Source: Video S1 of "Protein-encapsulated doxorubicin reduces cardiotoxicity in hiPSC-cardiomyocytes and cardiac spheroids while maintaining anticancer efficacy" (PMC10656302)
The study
The authors compare the chemotherapy drug doxorubicin in its standard unformulated form (UF DOX) with SPEDOX-6, in which several doxorubicin molecules are encapsulated, without covalent bonds, in a single human serum albumin protein. They test both on human cancer cell lines and on heart cell types made from human induced pluripotent stem cells (hiPSCs).

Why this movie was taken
It is part of the functional tests on hiPSC-derived cardiomyocytes (day 30 or later of differentiation) in two-dimensional culture, which contract spontaneously. It is greyscale transmitted-light imaging with no fluorescent marker. One field fills the frame at a time, and a printed label names the condition: the first frame reads DMSO (vehicle control), the last reads SPEDOX-6 (>5 µM UF DOX Equivalent) 48 hr. UF DOX clips are expected in between, but their order and doses are not confirmed here. Different conditions are separate clips, not one continuous recording. The methods give 15 frames per second for 10–20 s per region; playback speed in this file is not stated. There is no scale bar in the frames shown.

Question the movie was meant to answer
How does the spontaneous beating of the cardiomyocytes compare between vehicle, UF DOX and SPEDOX-6?

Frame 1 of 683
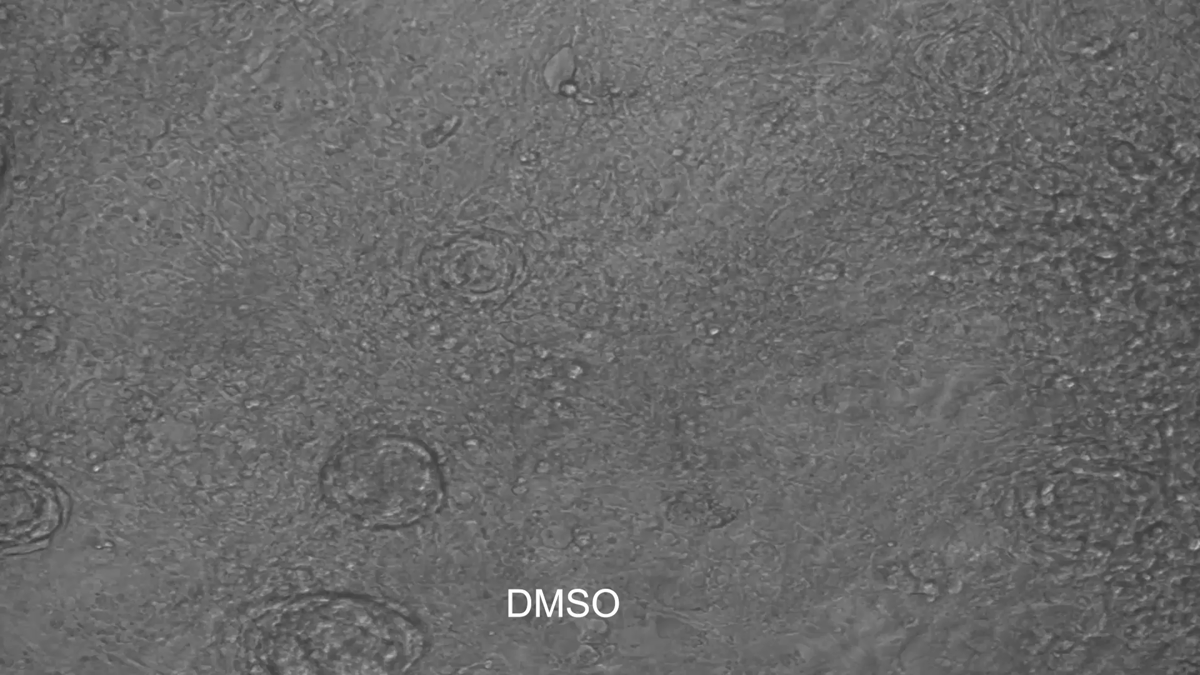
These human iPSC-derived cardiomyocytes form a confluent sheet that should beat without any nerve input. In such cultures, spontaneous depolarisation fires an action potential, calcium enters through L-type channels and triggers more release from the sarcoplasmic reticulum, and the sarcomeres shorten. Gap junctions pass the excitation on, so neighbours contract nearly together, and calcium pumping back into the store and out of the cell lets them relax. In unlabelled transmitted light, beating will therefore show only as rhythmic displacement of cell texture.

The experiment asks whether doxorubicin disrupts this cycle, and whether carrying it inside albumin spares it. In other work, doxorubicin poisons topoisomerase IIβ, damages mitochondria and disturbs calcium handling, any of which could weaken or stop beating before or as cells die.

Here the vehicle-treated cells look well attached: they cover the field as a continuous, finely textured layer with no widespread rounding or gaps, so the tissue needed for coupled contraction is in place. The layer is uneven, with a denser, probably thicker region along one side and several round, concentrically contoured structures that may be raised domes or cell aggregates; being present in vehicle, these are not drug effects. A single frame cannot show beating, its rate or its synchrony.

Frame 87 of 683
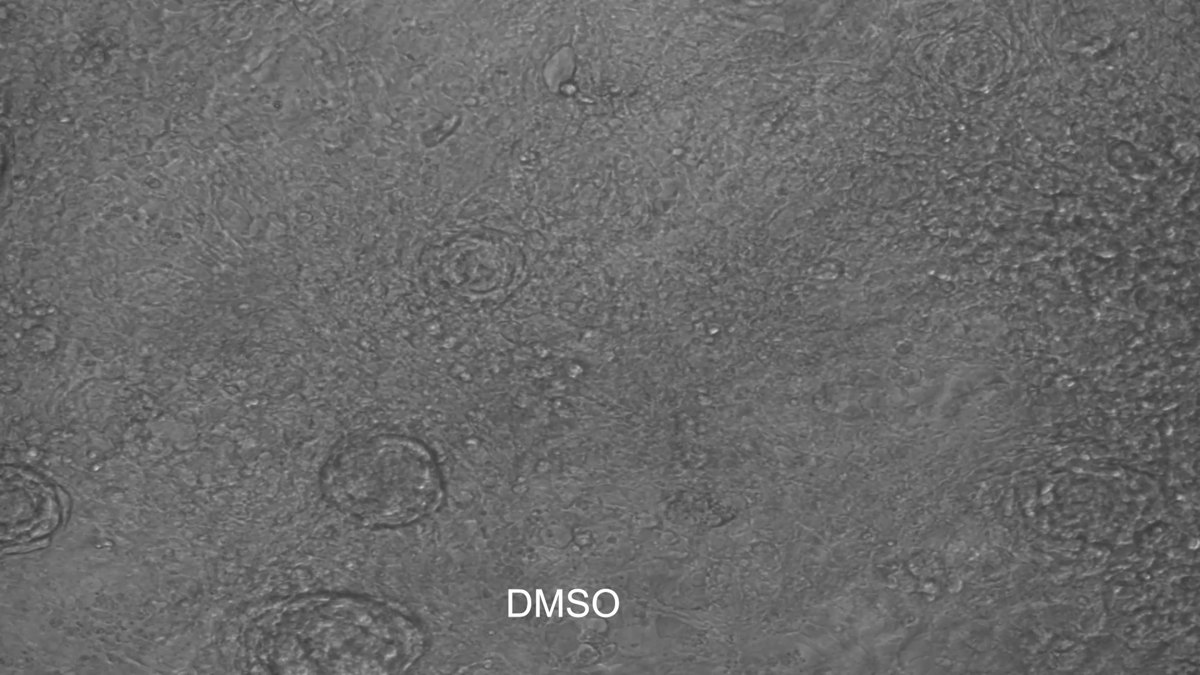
The vehicle-treated cardiomyocytes contract and relax once in this interval. The sheet starts to shorten at about frames 15–17, is most displaced at about 23–31, has recoiled half-way by about 38 and lies close to its resting arrangement by about 50, where it stays through frame 87. Fast shortening and slower recovery fit sarcomeres pulling during a calcium transient, then lengthening as calcium is cleared and the stretched sheet recoils.

More than three quarters of the field moves, but different parts travel in different directions, which a stage shift could not produce. The dense region and the rounded dome at the lower edge are displaced most, by nearly half a percent of the field's width, while the neighbouring domes and the central contoured structure move less. The domes are therefore not uniformly anchored, and displacement alone cannot tell a cell that generates force from one that is pulled.

Most of the field starts moving within a few frames, as expected if the cells are coupled electrically, mechanically or both. No second beat occurs by frame 87, but one beat gives no interval.

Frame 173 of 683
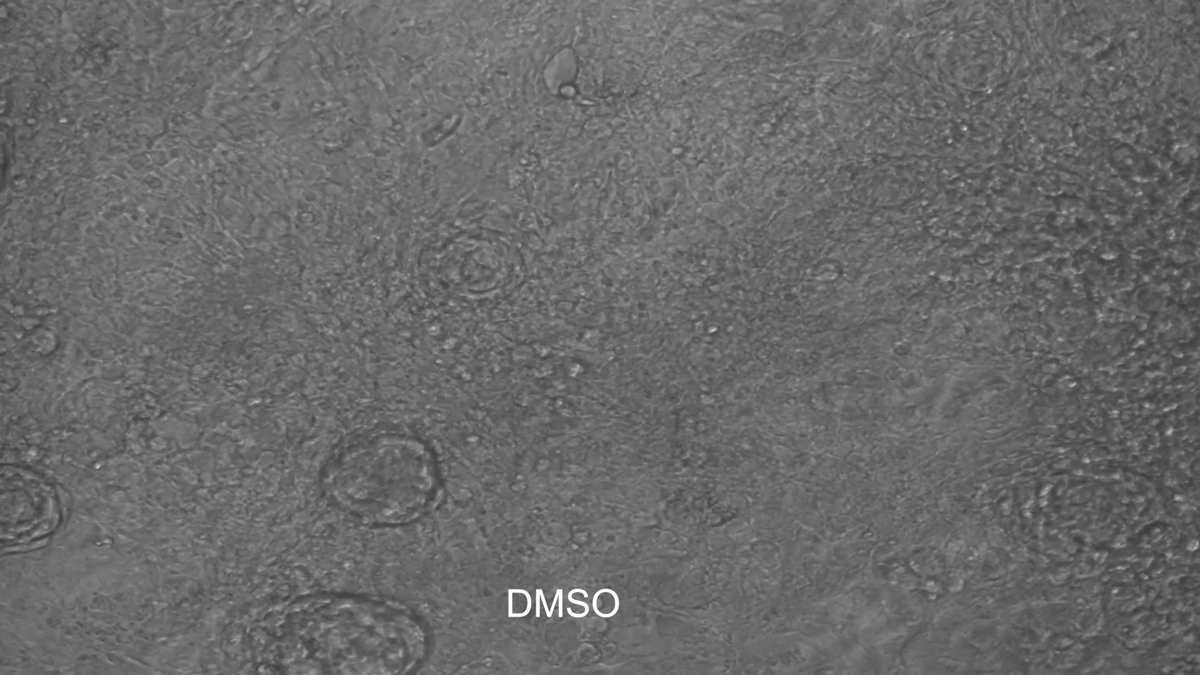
The vehicle-treated cardiomyocytes rest through most of this interval and then begin to contract again. The sheet holds one relaxed arrangement from frame 87 to about 167, apart from a very slow creep, and starts to move at about frame 169. By frame 173 the dense region and the lower-edge dome are clearly displaced, and the central contoured structure is pulled sideways.

Each region moves in the same direction as in the first contraction, so this is a second beat with a repeated pattern of force and anchorage, rather than a random disturbance. The texture really travels; contrast also changes, probably because shortening cells thicken and tilt.

No beat falls within the quiet stretch. The two onsets are about 152 frames apart, so the cells spend most of the cycle in diastole, with calcium low until a pacemaking region reaches threshold again. A single interval says nothing about how regular the rhythm is.

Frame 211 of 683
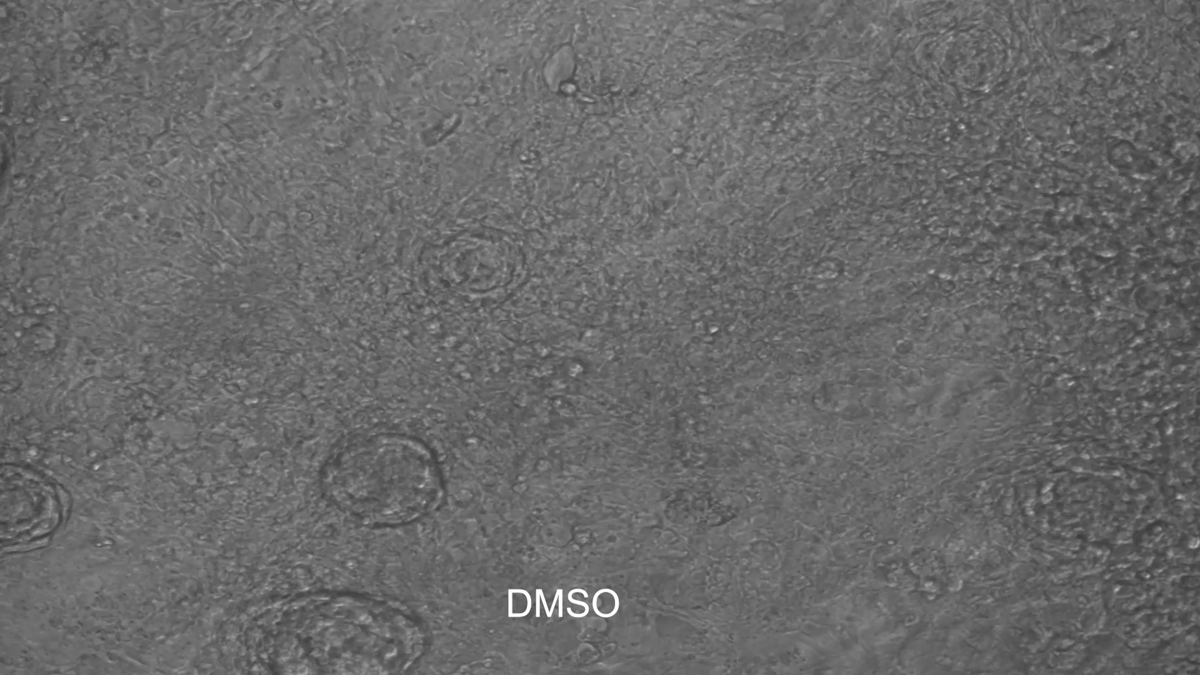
The vehicle-treated cardiomyocytes complete their second contraction and relax. Shortening peaks at about frames 179–181, has recovered half-way by about 190, and the sheet is close to rest by about 199. The rise and fall form one smooth contraction, about as large and as long as the first, and the map of movement across the field is nearly identical, so the same cells pull against the same attachments from beat to beat.

The shortened state probably lasts while cytosolic calcium stays high enough to keep myosin cycling on actin. As SERCA and the sodium–calcium exchanger clear the calcium, the cross-bridges detach and the stretched sheet recoils. The dome at the lower edge is again displaced as far as the dense region, while its neighbours move less, so the domes differ in how they are anchored or loaded.

The slight texture difference at frame 211 comes without displacement and is not a new beat.

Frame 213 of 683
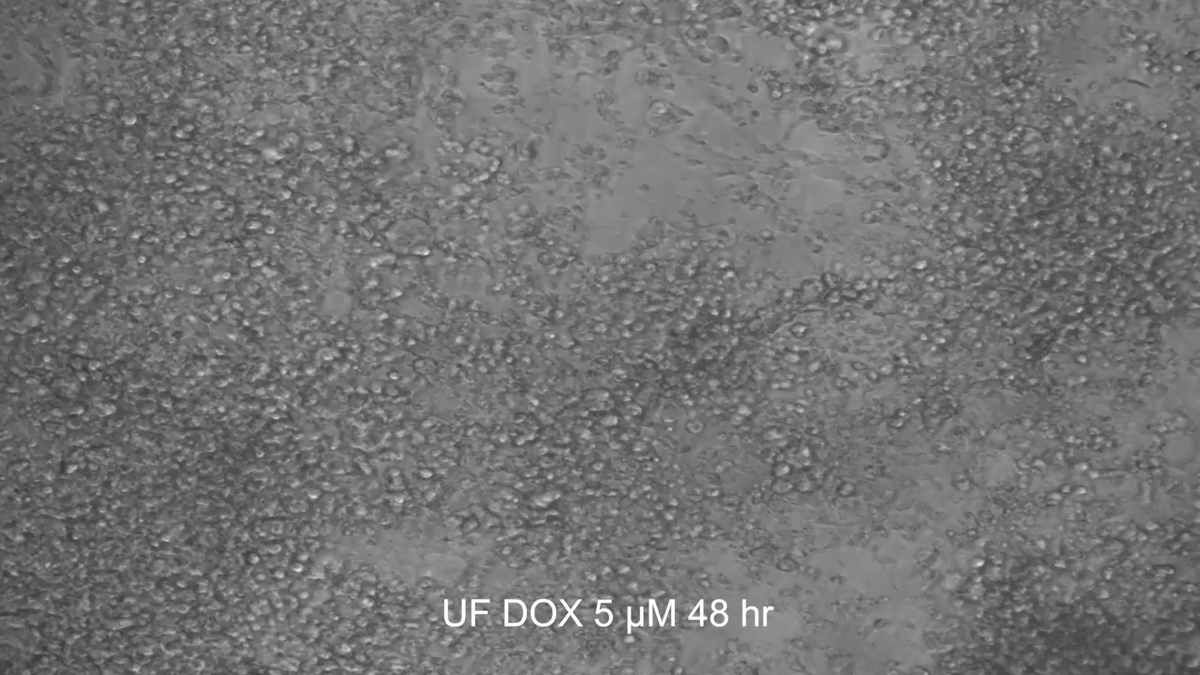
After 48 hours in 5 µM unformulated doxorubicin, these cardiomyocytes seem to be losing the connected sheet that coupled contraction needs. This is a different culture, so the change from the vehicle clip is a comparison between conditions, not something that happened over these frames. The cells are mostly small, rounded and refractile, packed in granular masses, and smooth areas with few cells lie between them, holding only scattered remnants.

Rounding suggests that cells have drawn back from their neighbours and that their cytoskeleton has collapsed, as in apoptosis or other death. In other work on human stem cell-derived cardiomyocytes, doxorubicin causes apoptotic and necrotic death with topoisomerase IIβ-dependent DNA breaks, mitochondrial dysfunction and raised calcium [PMC4855185]; in young cultures of about 30 days, topoisomerase IIα may matter more [PMC6584544]. Falling ATP would also starve myosin and SERCA, and lost contacts would break gap-junction conduction.

Uneven plating could explain some of the gaps, though less easily the widespread rounding. Without a viability marker, death is inferred, and one frame cannot show whether any cells still beat.

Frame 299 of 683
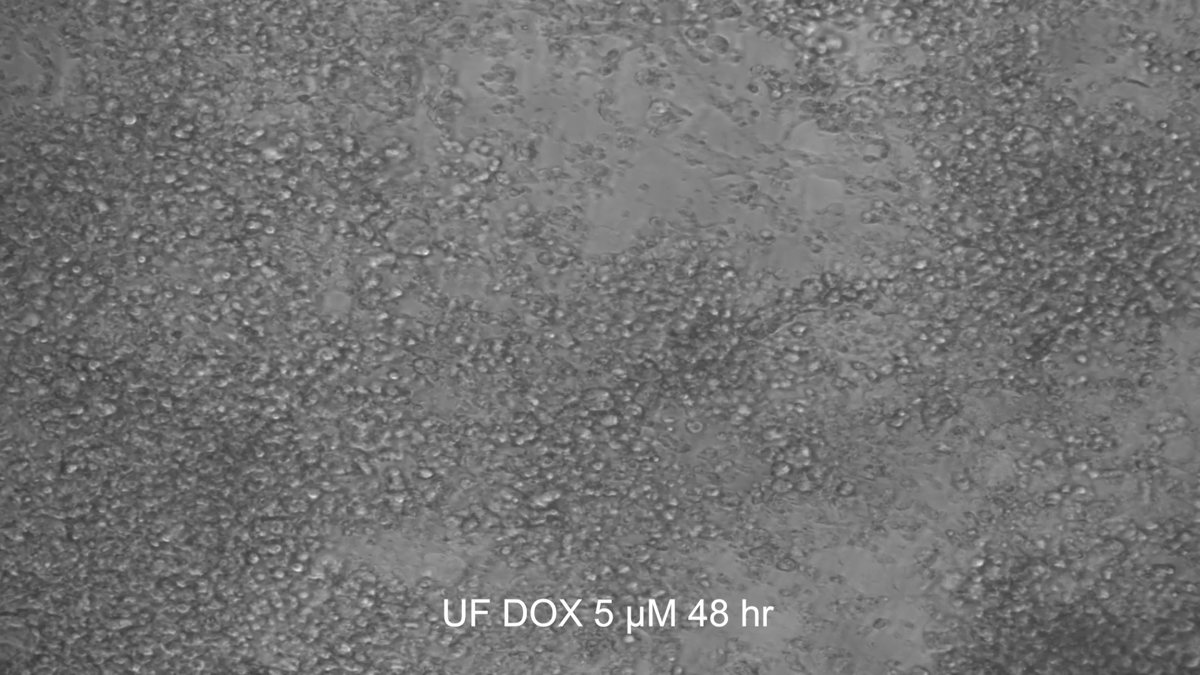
The cardiomyocytes exposed to unformulated doxorubicin do not contract over this interval. The rounded cells, the dense masses and the edges of the sparse patches keep their places throughout frames 213–299, with no brief pulse of movement in any part of the cell masses. This stretch is still shorter than the roughly 117 frames for which the vehicle sheet rested between its beats, so on its own it could be a long diastole; longer stillness would be needed to claim arrest.

If beating has stopped, the cells may be dead, too short of ATP or too disturbed in calcium handling to contract, or no longer excitable. Broken coupling alone is a weaker explanation, because isolated living cardiomyocytes can still twitch individually, and no such local movement is seen here.

The rounded cells do not drift either, so many are probably still held by residual adhesions or matrix.

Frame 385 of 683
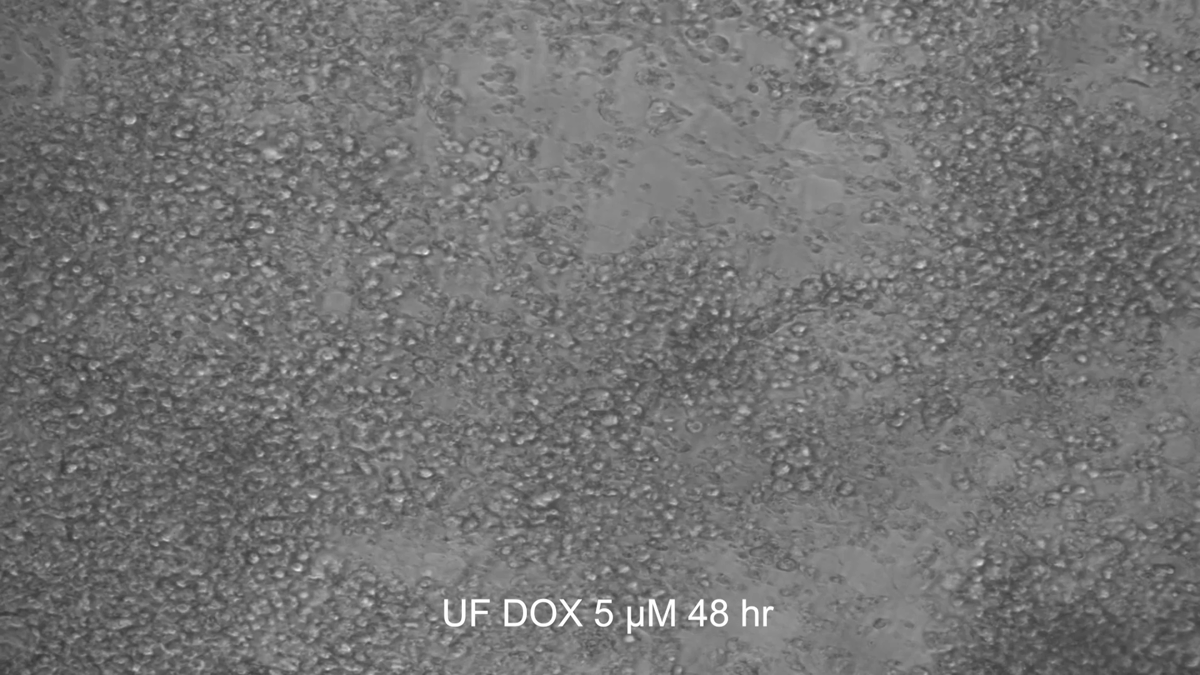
The doxorubicin-treated cardiomyocytes remain still. Individual rounded cells and the borders of the sparse patches keep their places from frame 299 to 385, with no pulse of deformation. The stillness now spans about 172 frames, longer than the roughly 152 between contraction onsets in the vehicle clip. If both clips play at the same speed, beating at the vehicle rate would have produced at least one contraction by now, which strengthens the case for arrest. A moderately slower rhythm is not excluded.

Stillness need not mean slack muscle. Cells that run out of ATP while calcium stays high can lock in rigor contracture, which would also leave them short and rounded; this is a guess that the movie cannot separate from death with loss of the contractile apparatus. The absence of new blebbing or detachment says little, because cell loss usually unfolds over hours and the clip probably lasts only seconds.

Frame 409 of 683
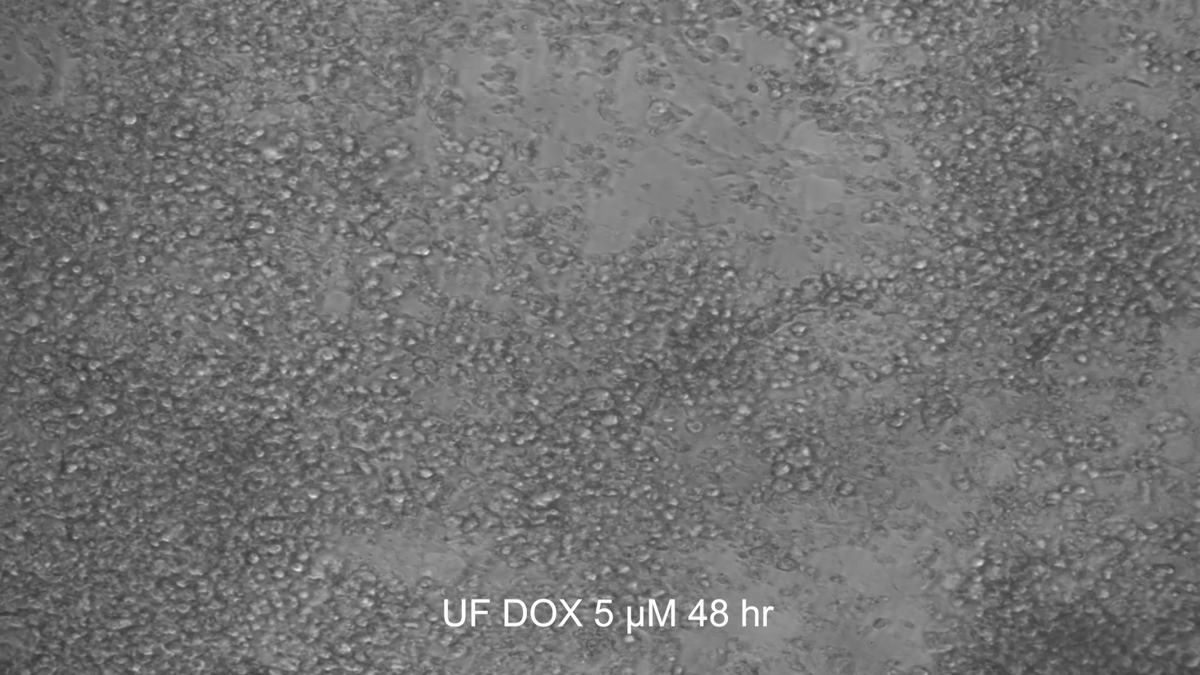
The cardiomyocytes in unformulated doxorubicin still do not contract: from frame 385 to 409 the rounded cells and the edges of the sparse patches hold their positions, and the faint texture changes in the dense mass are no larger than flicker. Vehicle contractions lasted about 30 frames from onset to near rest, so one of similar size could not have come and gone unseen. The whole stretch without a beat is now about 196 frames, more than one vehicle cycle. That argues against a normal rate, but one clip of this length cannot exclude very slow beating, or twitches too small to resolve.

The sparse patches are not entirely bare: faint, thin, spindle-like outlines among the scattered remnants could be flattened surviving cells, possibly non-myocytes, or just residual matrix. Neither would be expected to generate visible beats, and without a marker their identity is a guess.

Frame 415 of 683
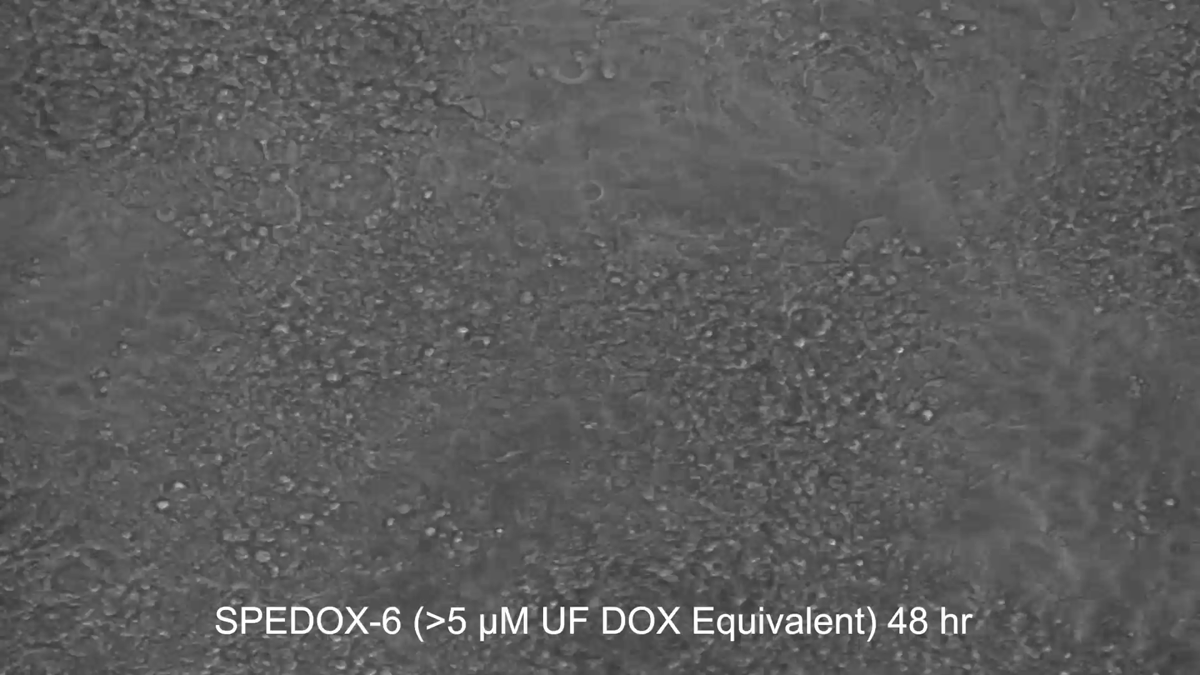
After 48 hours in SPEDOX-6, these cardiomyocytes appear to keep more of a connected layer than those in unformulated doxorubicin, although the label gives an equivalent dose above 5 µM. The unformulated-drug cells stayed still through frame 412; this is a separate culture, so the difference is not recovery. Granular cell patches merge into smoother regions with faint, wavy texture, which could be flattened cells or matrix rather than bare dish. Bright rounded cells are scattered rather than packed throughout, and a few ring-like contours recall the vehicle sheet. The layer is still patchier than vehicle, so some toxicity or uneven plating is possible, and the dimmer, softer image could hide rounding.

If sparing is real, albumin encapsulation probably limits how much free doxorubicin enters the cells or how fast, protecting DNA and mitochondria; this is a guess, since drug uptake is not imaged. One frame of this clip cannot show whether the layer beats.

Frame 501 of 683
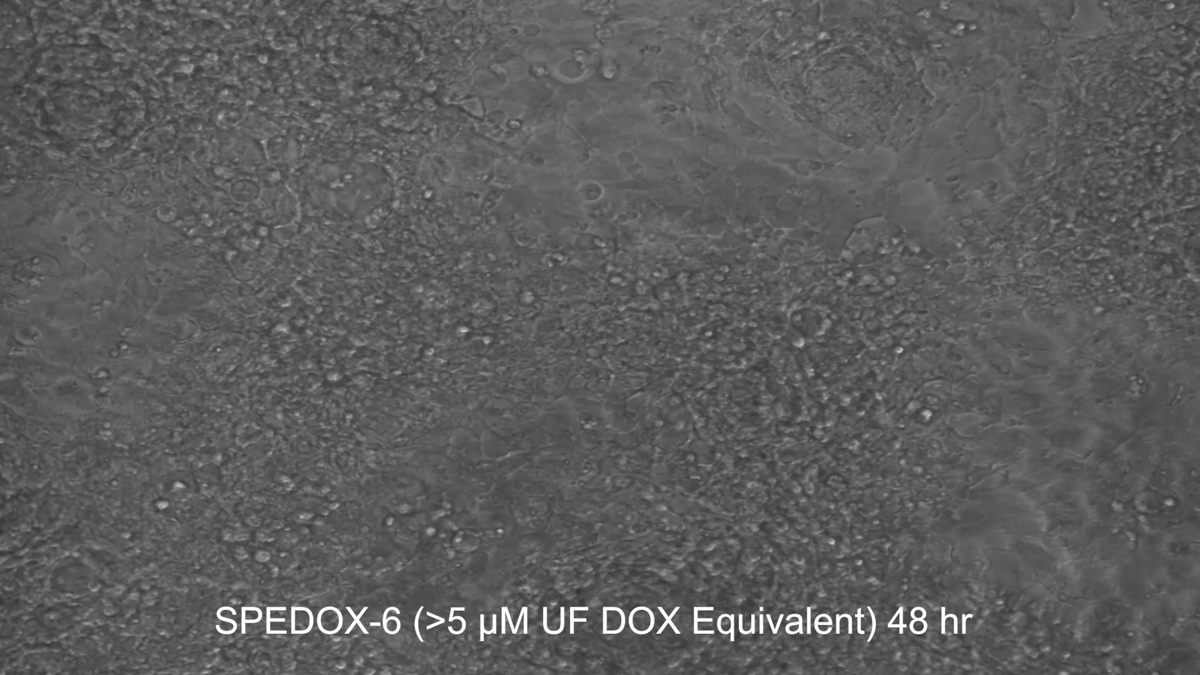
The cardiomyocytes exposed to SPEDOX-6 contract and relax once, and the movement spreads through most of this culture. Shortening starts at about frames 433–435, peaks at about 449–453, has recovered half-way by about 463, and the sheet is near rest by about 478. The rise and fall form one prolonged contraction, not two beats.

The dense patch moves most, by about 0.6 percent of the field's width, away from the flattened cells beside it. Cells and ring-shaped landmarks in the upper smooth area also move, some toward the patch and some in other directions, and the dense cells in the far upper corner shift the opposite way from the patch. These differing directions rule out a stage shift. The flattened cells nearest the patch are drawn toward it and those farther away hardly move, as if passive and anchored.

The movement is as large as in vehicle, and most of the field starts within a few frames, so excitation still reaches sarcomeres across much of the layer. The return implies that enough ATP and calcium removal remain for cross-bridges to detach. The unformulated-drug culture showed no comparable movement, so this supports functional sparing. One event gives no beating rate.

